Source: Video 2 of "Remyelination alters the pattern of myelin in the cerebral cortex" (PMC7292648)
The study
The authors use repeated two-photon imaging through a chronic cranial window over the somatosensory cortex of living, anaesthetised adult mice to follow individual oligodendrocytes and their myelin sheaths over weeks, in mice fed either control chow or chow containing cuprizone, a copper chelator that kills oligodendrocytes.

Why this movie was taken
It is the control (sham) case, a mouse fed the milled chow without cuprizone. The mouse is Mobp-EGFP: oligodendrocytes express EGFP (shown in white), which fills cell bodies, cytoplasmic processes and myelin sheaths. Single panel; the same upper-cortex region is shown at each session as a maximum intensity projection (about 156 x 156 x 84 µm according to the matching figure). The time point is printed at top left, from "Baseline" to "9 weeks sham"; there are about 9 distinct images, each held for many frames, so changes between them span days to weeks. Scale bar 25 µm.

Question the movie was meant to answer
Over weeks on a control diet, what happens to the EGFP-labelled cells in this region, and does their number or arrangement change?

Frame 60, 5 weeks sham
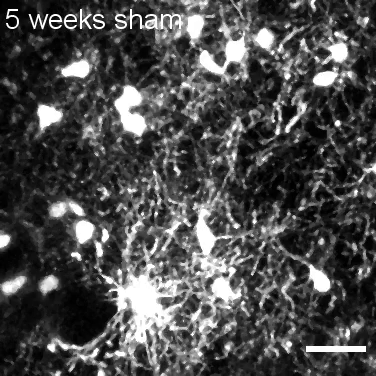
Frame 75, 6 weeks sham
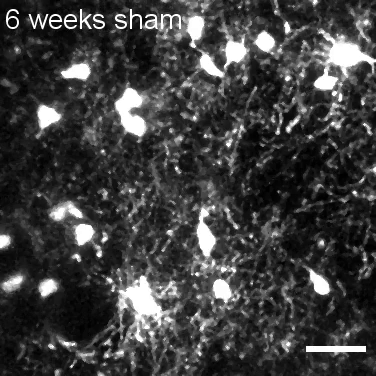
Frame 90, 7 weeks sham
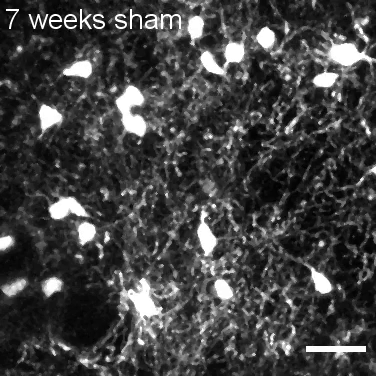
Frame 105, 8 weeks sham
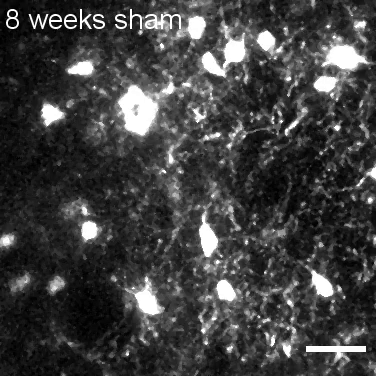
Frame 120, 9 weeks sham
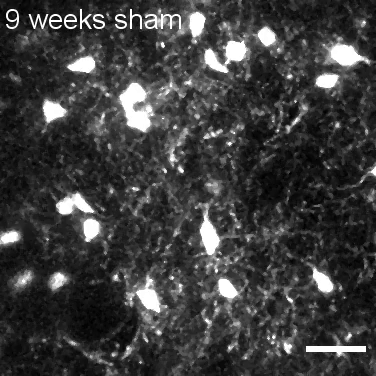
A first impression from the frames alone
EGFP-filled cytoplasm closes the C into a ring at 8 weeks and is mostly gone at 9, leaving a small bright remnant. Seen: a stable C shape from baseline to 7 weeks becomes a larger closed ring with a small dim centre at 8, with hazy label around it and short intense segments to its right. At 9 the C is back with a bright remnant at its open side. This happens in a session when most of the field is dimmer, so general gain does not explain it. Inference: a newly differentiated oligodendrocyte that failed within about a week; alternatively transient swelling of the older cells or a depth change that brings a third cell into view. It would be the only candidate cell death in the control movie, and would mean weekly net counts understate how many precursors attempt differentiation.

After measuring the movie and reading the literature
Extra cell body flashes up: probably depth shift
In a healthy mouse, one extra bright oligodendrocyte-like body appears beside two old cells in one weekly image and is almost gone in the next, but established cells on the left of the same field shrink or vanish and then recover in the very same sessions, so a tilt or shift of the imaged depth is likelier than a cell being born and dying.

Two things come first. The deciding test, single planes at weeks 7, 8 and 9, cannot be run on a projection. And the simplest version of my explanation failed a test: over nine sessions, brightness at the extra-body site does not track the cells that go missing.

What is seen, once, at one site in one control mouse: the C-shaped pair at upper left covers 107-155 µm2 in eight sessions and 192 µm2 at week 8, when it closes into a ring. The addition is a soma-sized body of about 55 µm2 on the open side, with a process running up and right; an 11 µm2 bright piece remains at week 9. The gain of +170 is twice the largest among 7,717 random positions elsewhere. The field as a whole was not dimmer; the loss was on the left.

The first reader inferred a newborn oligodendrocyte that failed. The same sessions hold a competing account. From week 7 to 8, 6 of 6 tracked somata at left shrink, two nearly vanishing, while 7 of 8 at right grow; at week 9, 6 of 6 at left recover and 7 of 8 at right shrink. The only soma loss detected in eight intervals is one of those left cells, exactly when the ring forms, and it returns exactly when the ring opens. A cell that returns had not died. When partly clipped it also leaves a dim body with a small bright piece, like the week-9 remnant. I infer that the imaged depth tilted at week 8 and brought a body near the slab face into view, about 65% likely.

Against this, one left cell also dimmed at weeks 5-6 with no ring, the C lies between the shrinking and growing sides, and texture beside it changed about as much as at known new-cell sites, with week 9 closer to week 8 than to week 7. A failed newborn keeps about 17%, and a surviving new cell about 12%. Segments nearby outlast the body, while the paper defines lost cells as losing processes and sheaths first; that rule comes mainly from mature cells, and ownership of the segments is not shown.

The paper shows this region only at baseline and 6 weeks, and plots two additions and no loss to week 8. Control loss is near zero in Fig 2. It acknowledges imperfect registration and about 10 µm displacement of stable cells. Heavy loss of differentiating precursors in adult cortex is already published. No other control movie exists to test a repeat.

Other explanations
(1) New oligodendrocyte that failed within a week, about 17%. For: soma-sized with a process; local texture correlation falls to 0.44, as at sites of known added or brightening cells (0.36-0.46); the known week-4 cell also starts with few radial processes; differentiating precursors are often lost in adult cortex. Against: left-right soma changes in the same sessions; nearby segments outlast the soma, whereas lost cells are defined as losing processes and sheaths first, a rule drawn mainly from mature cells; Fig 1F shows no loss and two additions in this region, though a cell first seen at week 8 could not be drawn there. That the segments belong to this body is not shown.
(2) New surviving oligodendrocyte, appearing at week 8 and clipped out at week 9, about 12%. Overlaps with the best explanation; not separable without z-planes.
(3) Swelling of the two old cells, about 3%. Against: the addition is one-sided with a separate process.
(4) Gain or blur, about 2%. Some right-hand somata do grow at week 8, but by at most 20%, and the ring is absent in the brighter sessions at weeks 3 and 5.

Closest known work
Nearest opened: PMC8335399 (review, passages read), which reports from Hughes et al. 2018 that about 78% of differentiating precursors in middle-aged mouse cortex are lost, with a premyelinating stage of about 2 days. So the idea that net counts understate attempts is already published. Left as new, only if the rival is true: one Mobp-EGFP-positive body lost within about a week. Hughes 2018 itself was not opened.
PMC7292648 (source, opened in part): same region; acknowledges imperfect registration and displacement; no mention of this event in the parts read.
PMC8072161 (passages read): same reporter and preparation; cells with somata under 500 µm3 had over 90% probability of disappearing within a week; no matching one-week newborn in the passages read.
PMC7525521: search summary only.

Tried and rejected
Whole-field gain as cause: rejected. Session-by-session correlation of third-body brightness with the two vanishing cells: null, counts against a single rigid shift. Texture correlation as proof of new sheaths: positive at the C but spread over the left-centre of the field, so not specific. First random-placement test included the site itself; repeated excluding it. Automated one-session search in other movies: unusable, saturated sheaths give many false blobs. First area script failed, and its rerun used wrong coordinates; redone. Video 3 shows a late soma at 5 weeks of recovery (x~154,y~274) without a clear radial arbor, but it is the last session.

